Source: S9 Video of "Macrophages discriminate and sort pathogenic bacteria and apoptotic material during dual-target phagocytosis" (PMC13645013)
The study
The authors give cultured macrophages apoptotic cells, the bacterium Pseudomonas aeruginosa, or preformed clusters of bacteria attached to apoptotic cells (PA–AC clusters), and use confocal and live imaging to see how the macrophages deal with each target.

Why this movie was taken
It is a live view of the actin cytoskeleton while macrophages meet PA–AC clusters. The macrophages are RAW 264.7 mouse cells stably expressing LifeAct-RFP (red, F-actin). Apoptotic cells, made by UV irradiation of J774 mouse macrophages, are labelled with Cell Mask (gray). P. aeruginosa is shown in green (the caption says mCherry, so green would be a display colour). Macrophages and clusters were combined at a 1:5 ratio. Single panel, live spinning-disk confocal, 40x oil objective, 37 °C, 5% CO2; 40 frames. Frame interval, total duration and scale are not stated, and no clock or scale bar is visible in the first and last frames. A yellow arrow in the first frame points to a green bacterium on a gray apoptotic cell.

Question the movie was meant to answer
What does macrophage F-actin do, where and when, as the macrophage interacts with a cluster, and what happens to the bacteria and the apoptotic cell?

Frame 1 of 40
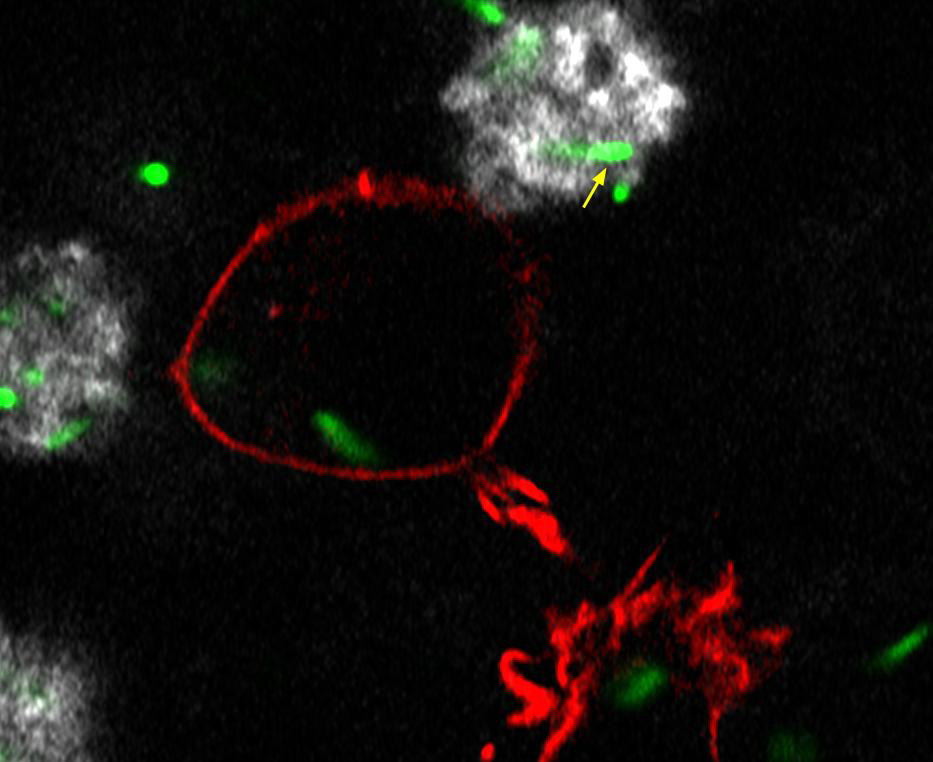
Two RAW 264.7 macrophages are meeting apoptotic cells that carry *P. aeruginosa*, and LifeAct-RFP reports where each macrophage builds F-actin. In phagocytosis generally, receptors that bind phosphatidylserine on dying cells, or bacterial surface ligands, signal through Rho-family GTPases to Arp2/3. Branched actin then pushes membrane around the target as a cup, and usually disassembles as the phagosome closes. A cluster offers both kinds of target at once, so the macrophage might swallow it whole, bite off part of it, or take the bacterium alone.

The central macrophage has not committed to any of these. Its F-actin is mostly a thin cortical shell, and where it touches the apoptotic cell the shell is faint and diffuse, with no cup. The arrowed bacterium lies on the apoptotic cell, still beyond the macrophage's cortex; it has a bright half and a dim half end to end, so it may be a dividing pair lying at a slight tilt. The apoptotic cell is about 70% of the macrophage's diameter in this plane, so whole engulfment would demand a lot of membrane and actin.

The neighbouring macrophage is far more active at its surface, with thick folds and spikes that are probably ruffles and filopodia. Rods also appear within both macrophages' outlines, with no actin coat; they may have been ingested earlier, but one optical plane cannot exclude bacteria lying above or below.

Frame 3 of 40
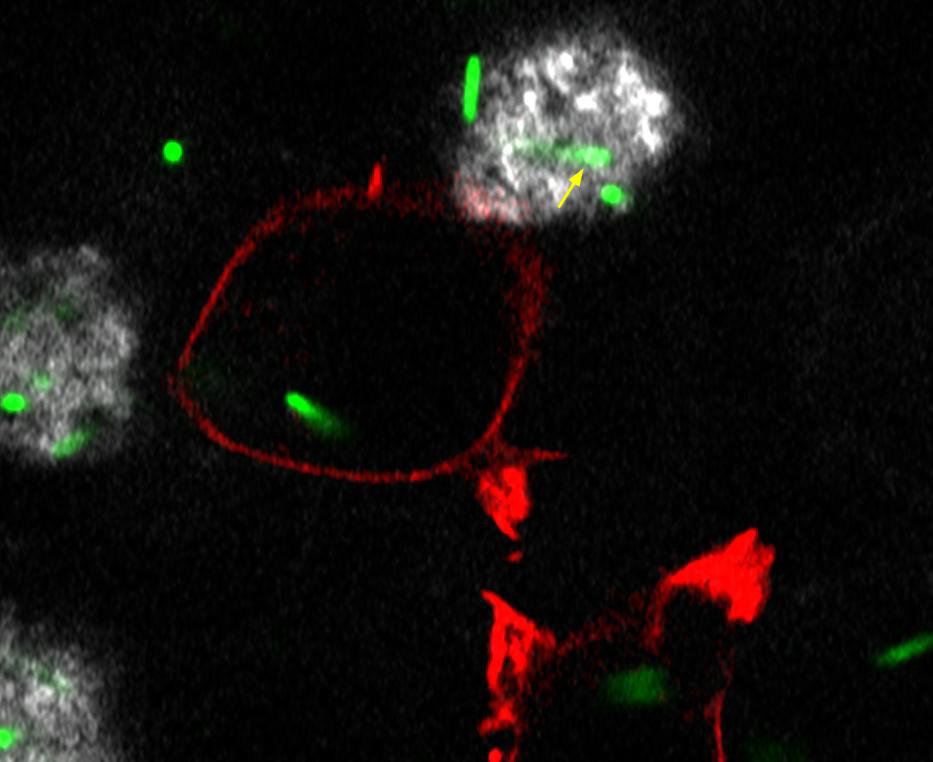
The central macrophage is now bringing F-actin against the apoptotic cell itself: LifeAct overlaps the target's near edge, and the cortex just beside the contact has become broader and fuzzier. This could be the start of a cup, with Arp2/3 building branched actin beneath engaged receptors, or a sloping membrane cut obliquely by the optical plane. No arms yet rise around the target. The apoptotic cell has settled slightly closer, and the arrowed bacterium moves with it, as expected if it is attached but not yet grasped.

Much denser actin lies elsewhere. The protrusion facing the neighbour has folded and shortened beside a new spike, while the neighbour has replaced its many small folds with two large ruffles. Neither is on a visible target, so this looks like constitutive ruffling or probing, typical of RAW cells. The rod within the central macrophage's outline has shifted but still lacks a sustained actin coat.

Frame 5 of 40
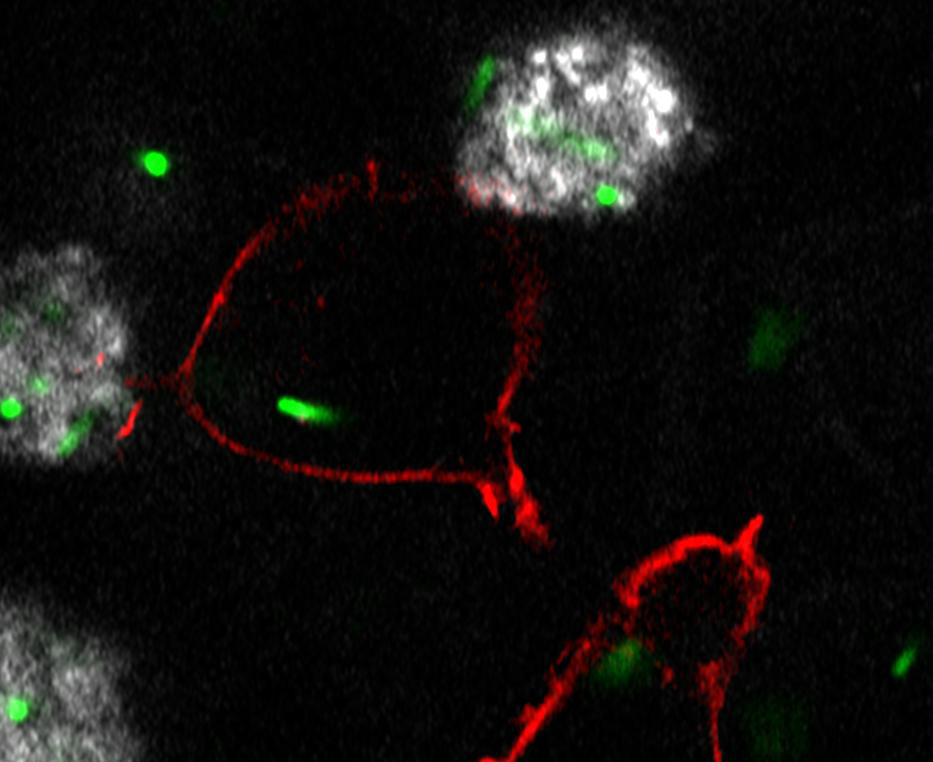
The central macrophage is now reaching for a second apoptotic cell. From the pointed corner that its cortex already had on the side away from the arrowed cluster, it sends out a thin F-actin process that ends at that cell's edge, where a short actin rod and a spot also appear. This is probably a filopodium, built of bundled actin, with the detached-looking pieces being parts that cross the optical plane. Such processes can capture targets and pull them in, but this apoptotic cell has not clearly moved.

At the first cluster, LifeAct still overlaps the near edge without spreading or raising arms, so the possible cup start has not progressed.

The neighbour has withdrawn the ruffle and brief spike facing the central macrophage, and rounded its other ruffle into a broad lobe with a dense actin rim. With no target visible inside, the lobe could be a protrusion or an opening macropinocytic cup. This rapid turnover supports target-independent ruffling.

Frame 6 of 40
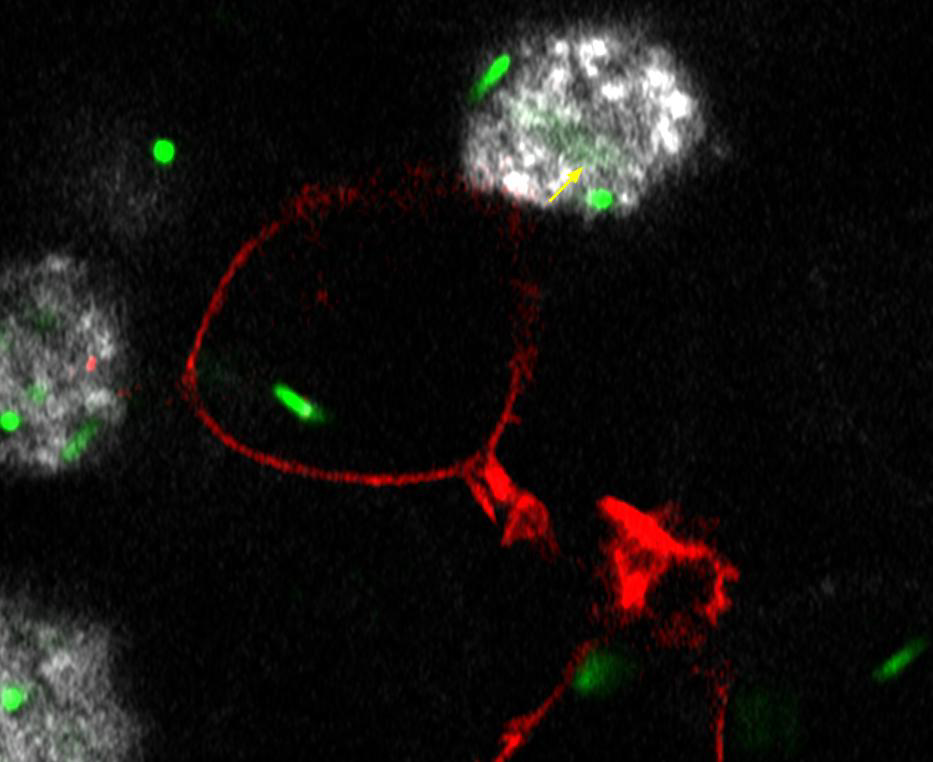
The neighbouring macrophage is collapsing its broad lobe: the thin actin rim has folded into thick, dense F-actin sheets around a smaller, irregular space, with gaps toward the cell body. Ruffles commonly fold back like this as Arp2/3-built sheets lose support at their leading edge. The folding could enclose fluid as a macropinosome, but no sealed vesicle is visible, and the sheets surround no target. The central macrophage's facing protrusion has likewise opened into small folded sheets.

Its contact with the second apoptotic cell was short-lived or has left the optical plane. The cortex keeps its pointed corner, but the process is gone, leaving only faint specks and a spot of F-actin on that cell, which has not been drawn closer. This favours a probing filopodium over a pulling one.

At the first cluster, LifeAct remains diffuse, overlapping only the near edge. Its bacteria remain on the apoptotic cell with no actin around them, so the macrophage still shows touch without engulfment.

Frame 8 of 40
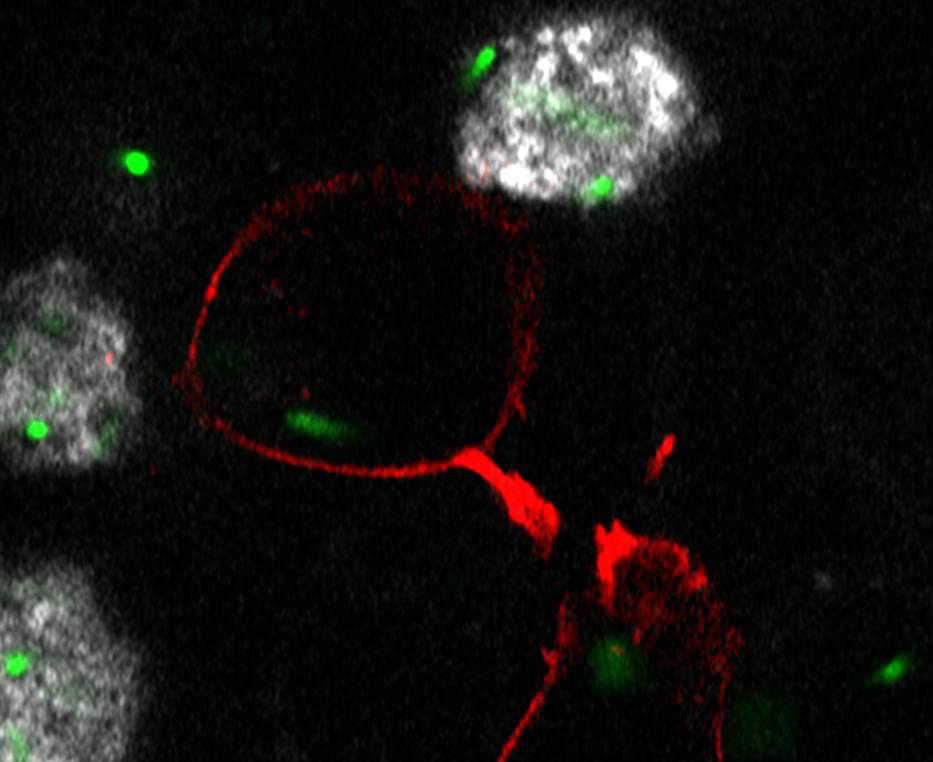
The central macrophage's F-actin is loosening from the first cluster rather than building a cup. LifeAct overlapped the near edge of the apoptotic cell a little more at first. The cell then shifted slightly outward with its attached bacteria, leaving most of the cortical band beside it. This weakens the cup-start reading and favours a loose contact, or a sloping cortex seen obliquely.

Its folded sheets facing the neighbour first narrowed, then consolidated into one thick, longer process, probably by renewed Arp2/3-driven polymerisation. The neighbour briefly rebuilt a continuous actin arch, so the earlier collapse was not a simple withdrawal. The arch then shrank to a dense edge and a diffuse mesh. The isolated actin rod nearby is probably part of a protrusion crossing the plane.

The second apoptotic cell has edged closer, carrying its actin spot. A tether could explain this, but so could drift, as no continuous process is visible. The rod within the central macrophage's outline has moved toward the cortex and blurred, still uncoated.

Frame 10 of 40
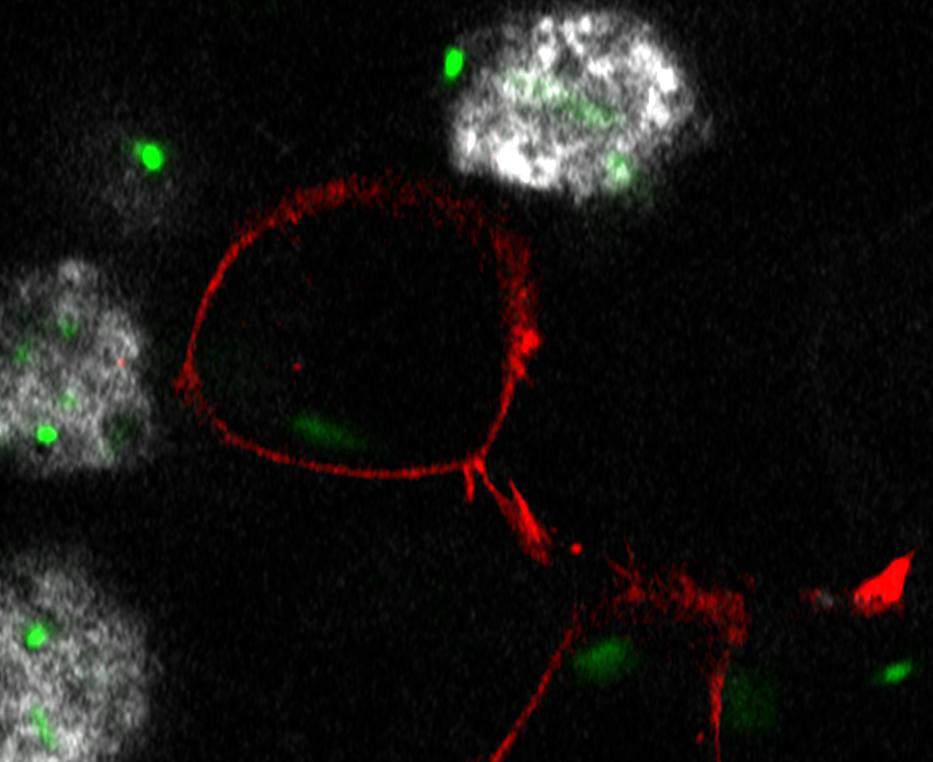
The central macrophage is letting the first contact lapse: its cortex and the apoptotic cell's near edge now have a narrow gap between them in this plane, and LifeAct no longer overlaps the target. The cortical band and a new small patch of F-actin strengthen on the flank beside it, but form no cup. Two other bacteria sit at the cluster's edges, both without actin: a rod on the side opposite the arrowed bacterium stays sharp, while a second one beside the arrowed bacterium blurs, probably by tilting or dropping out of focus.

Both macrophages are also dismantling or reshaping their facing protrusions. These came close together, with a faint strand between them, before the central cell's process frayed into a thin stalk, a fan and a spike. The neighbour's dense edge became a loose mesh with fine spikes, probably as severing and depolymerisation outpaced Arp2/3-driven assembly.

The second apoptotic cell moves closer again, but an untouched apoptotic cell and a bacterium shift the same way, favouring drift over a tether. Beyond the neighbour, a dense actin-rich protrusion enters the field, probably from an unseen macrophage. It lies near a bacterium without enclosing it.

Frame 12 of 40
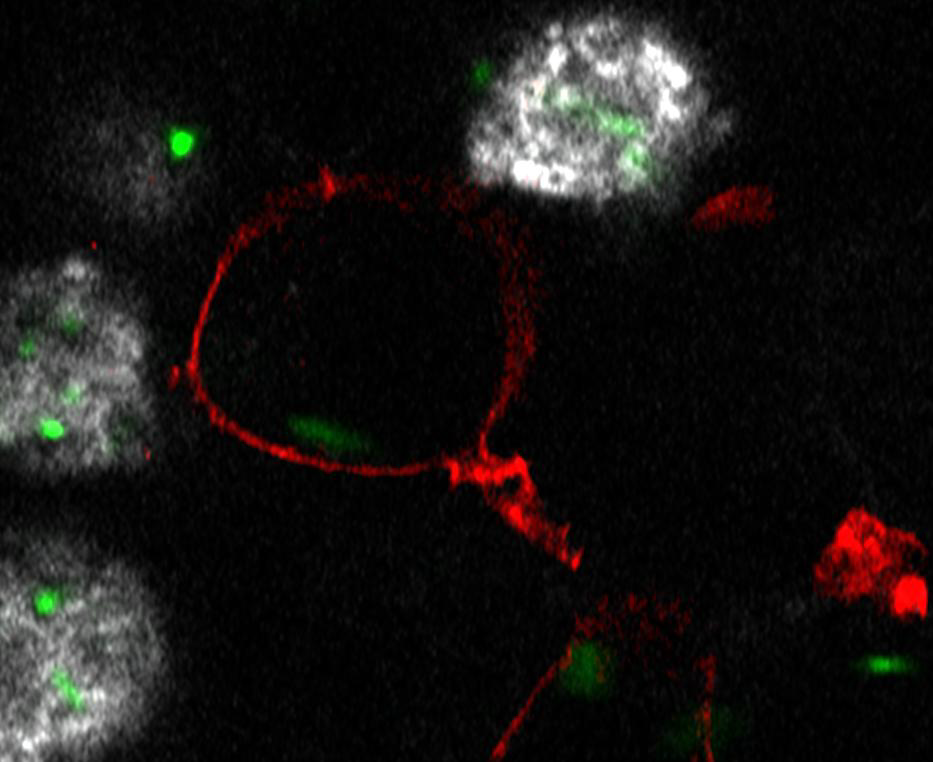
The macrophages are putting most of their F-actin into free-standing ruffles, not into a cup. The unseen macrophage's protrusion opens from a compact wedge into a hollow, dense-rimmed fold, then spreads into a crumpled mesh with a very dense knot. This is probably Arp2/3-driven ruffling, perhaps a macropinocytic cup, as the nearby bacterium stays outside it.

The neighbour's ruffle briefly condenses, then fades to scattered specks, consistent with disassembly or withdrawal from the optical plane. The central macrophage instead rebuilds its facing process, first thickening the base, then extending a continuous, folded sheet.

Against the first cluster, the central cell's flank patch has dissolved. Only diffuse LifeAct now reaches the apoptotic cell's near edge, so contact may be resuming, but without a cup. A faint speckle of LifeAct also appears over the apoptotic cell at the dim end of the arrowed bacterium, too weak to interpret alone. The edge rod on the opposite side turns, then dims, probably swinging out of focus, as no actin surrounds it. A diffuse F-actin patch appears beyond the apoptotic cell, separate from the central cortex; its owner is unclear, and it does not wrap the target.

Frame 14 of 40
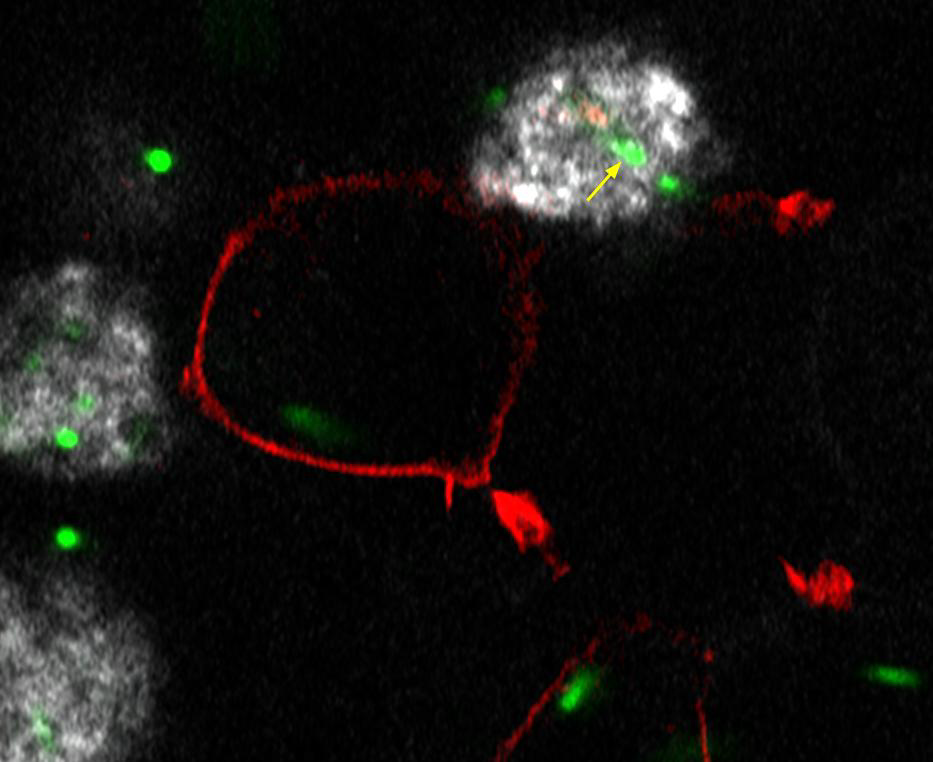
A macrophage now appears to be reaching the arrowed bacterium: the LifeAct speckle over the apoptotic cell strengthens into a distinct patch at the bacterium's dim end. The near-edge overlap with the apoptotic cell also returns, so contact there has resumed. The patch could be the tip of an Arp2/3-driven protrusion crossing this plane. No continuous link to the central macrophage's cortex is visible, but the second apoptotic cell shows no such signal, so Cell Mask bleeding into the LifeAct channel is an unlikely source. F-actin does not encircle the bacterium, and no cup surrounds the apoptotic cell.

The edge rod on the opposite side stays faint, so its fate is open. The other edge bacterium, beside the arrowed one, becomes sharp again at the apoptotic cell's margin without actin, supporting a tilt out of focus rather than uptake.

The unseen macrophage rounds its protrusion into a dense-rimmed fold, then shrinks it to a small fan with a spike. It holds no visible target, which fits transient ruffling or a macropinocytic attempt. The central macrophage's facing process breaks up and re-forms as a compact fold.

One of the neighbour's rods comes into focus just inside its cortex, making earlier ingestion more likely, though it has no actin coat.

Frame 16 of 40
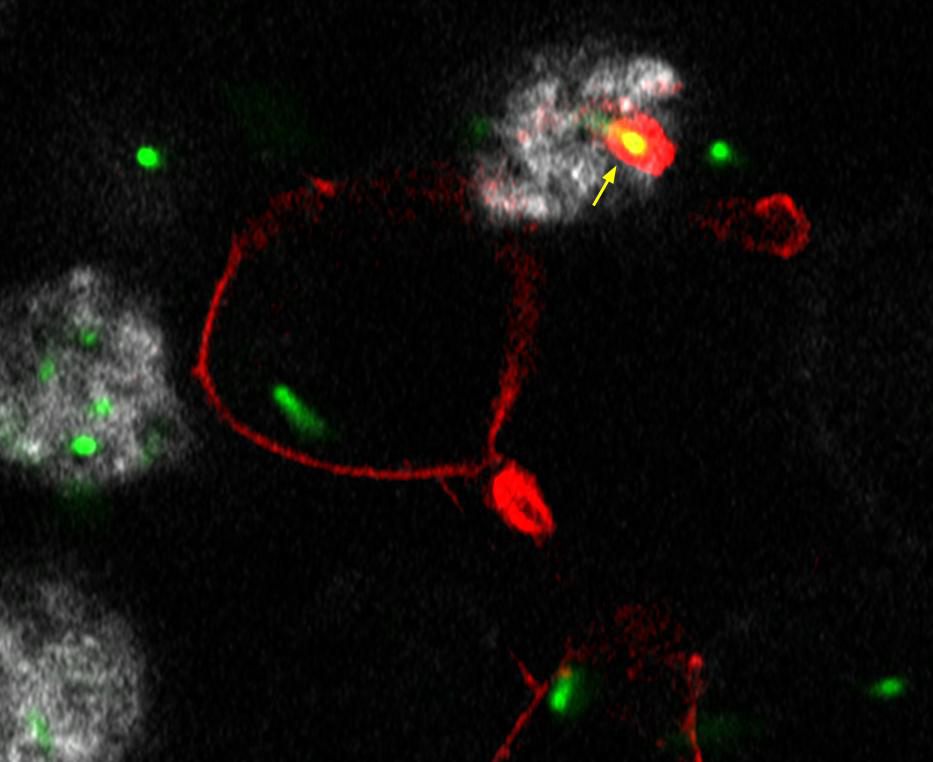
A macrophage is now building F-actin on the arrowed bacterium itself, the first dense target-centred assembly in this movie. The LifeAct patch first spread from the dim end over half of the bacterium, leaving the other end bare, then became a dense collar around it. This looks like a phagocytic cup, probably driven by Arp2/3 beneath receptors engaged by the bacterium or nearby apoptotic membrane. The bacterium's visible length shortens to about two thirds, so it is probably being tilted out of the plane as the actin takes hold.

The actin targets a small part of the cluster: the rest of the apoptotic cell remains unwrapped. Cell Mask is missing where the actin sits, so the protrusion has probably indented or displaced the apoptotic cell, though tilt could contribute. The central macrophage is the likeliest owner, arriving from another plane, but no continuous link to its cortex is visible, nor is closure.

The edge bacterium that lay beside the arrowed one now sits apart from the apoptotic cell without actin, so it has probably detached. Nearby, the separate actin patch opens into a rimmed fold, while the unseen macrophage's fan disappears, showing that target-free ruffling continues.

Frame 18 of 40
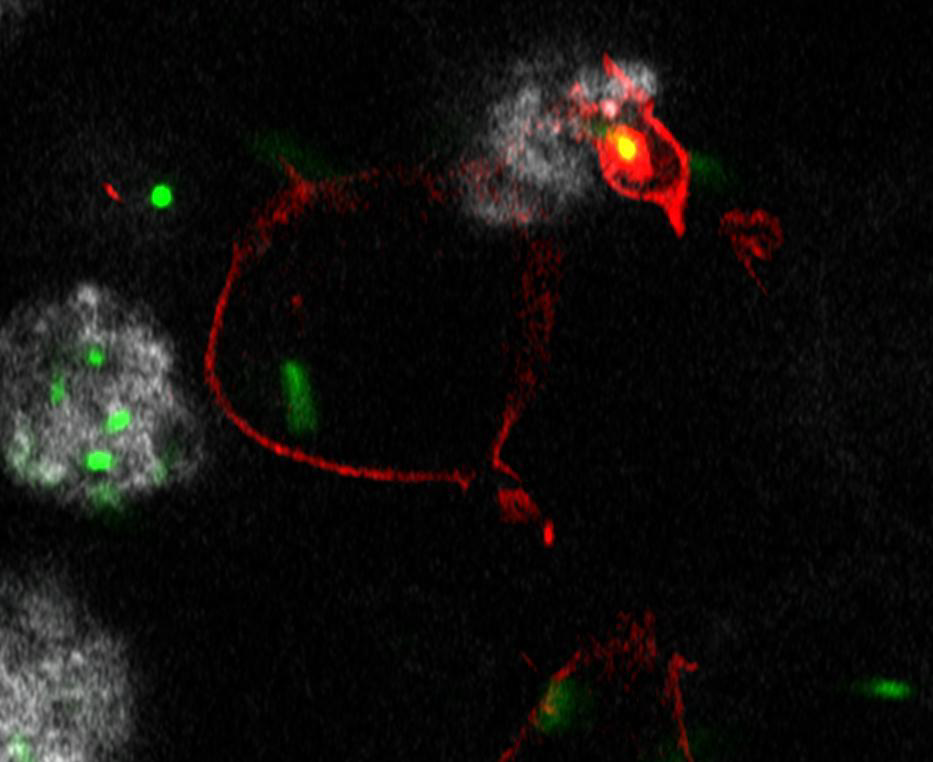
The macrophage is expanding the actin collar on the arrowed bacterium into a larger cup or ruffle-like pocket. F-actin first spreads outward as a dense, pointed sheet, then opens into a thin-rimmed chamber with a spike at each end. The bacterium stays at the chamber's inner side in a dense actin sheath, foreshortened to about half its flat length as if turned steeply through the plane, while the rest holds no visible target. That loose fit suggests Arp2/3-driven ruffling around the bacterium, perhaps with fluid trapped alongside, more than a tight zipper-like cup. The rim looks continuous here, but one plane cannot show that it has sealed.

A faint, speckled band of LifeAct now runs from the central macrophage's cortex across the apoptotic cell to the pocket. This is the first direct sign that the central cell owns the pocket, probably through a thin sheet passing over or under the target. One arm also reaches along the adjacent apoptotic lobe, yet most of that cell remains unwrapped. Its Cell Mask dims, blurs and occupies less of the plane, probably through tilt or focus, so removal of apoptotic material is not established. The detached bacterium also blurs, outside the pocket.

Away from the target, the neighbouring rimmed fold thins to a small mesh and spike, and the central macrophage's dense facing fold breaks down to fragments. F-actin thus persists on the bacterium while nearby ruffles fade.

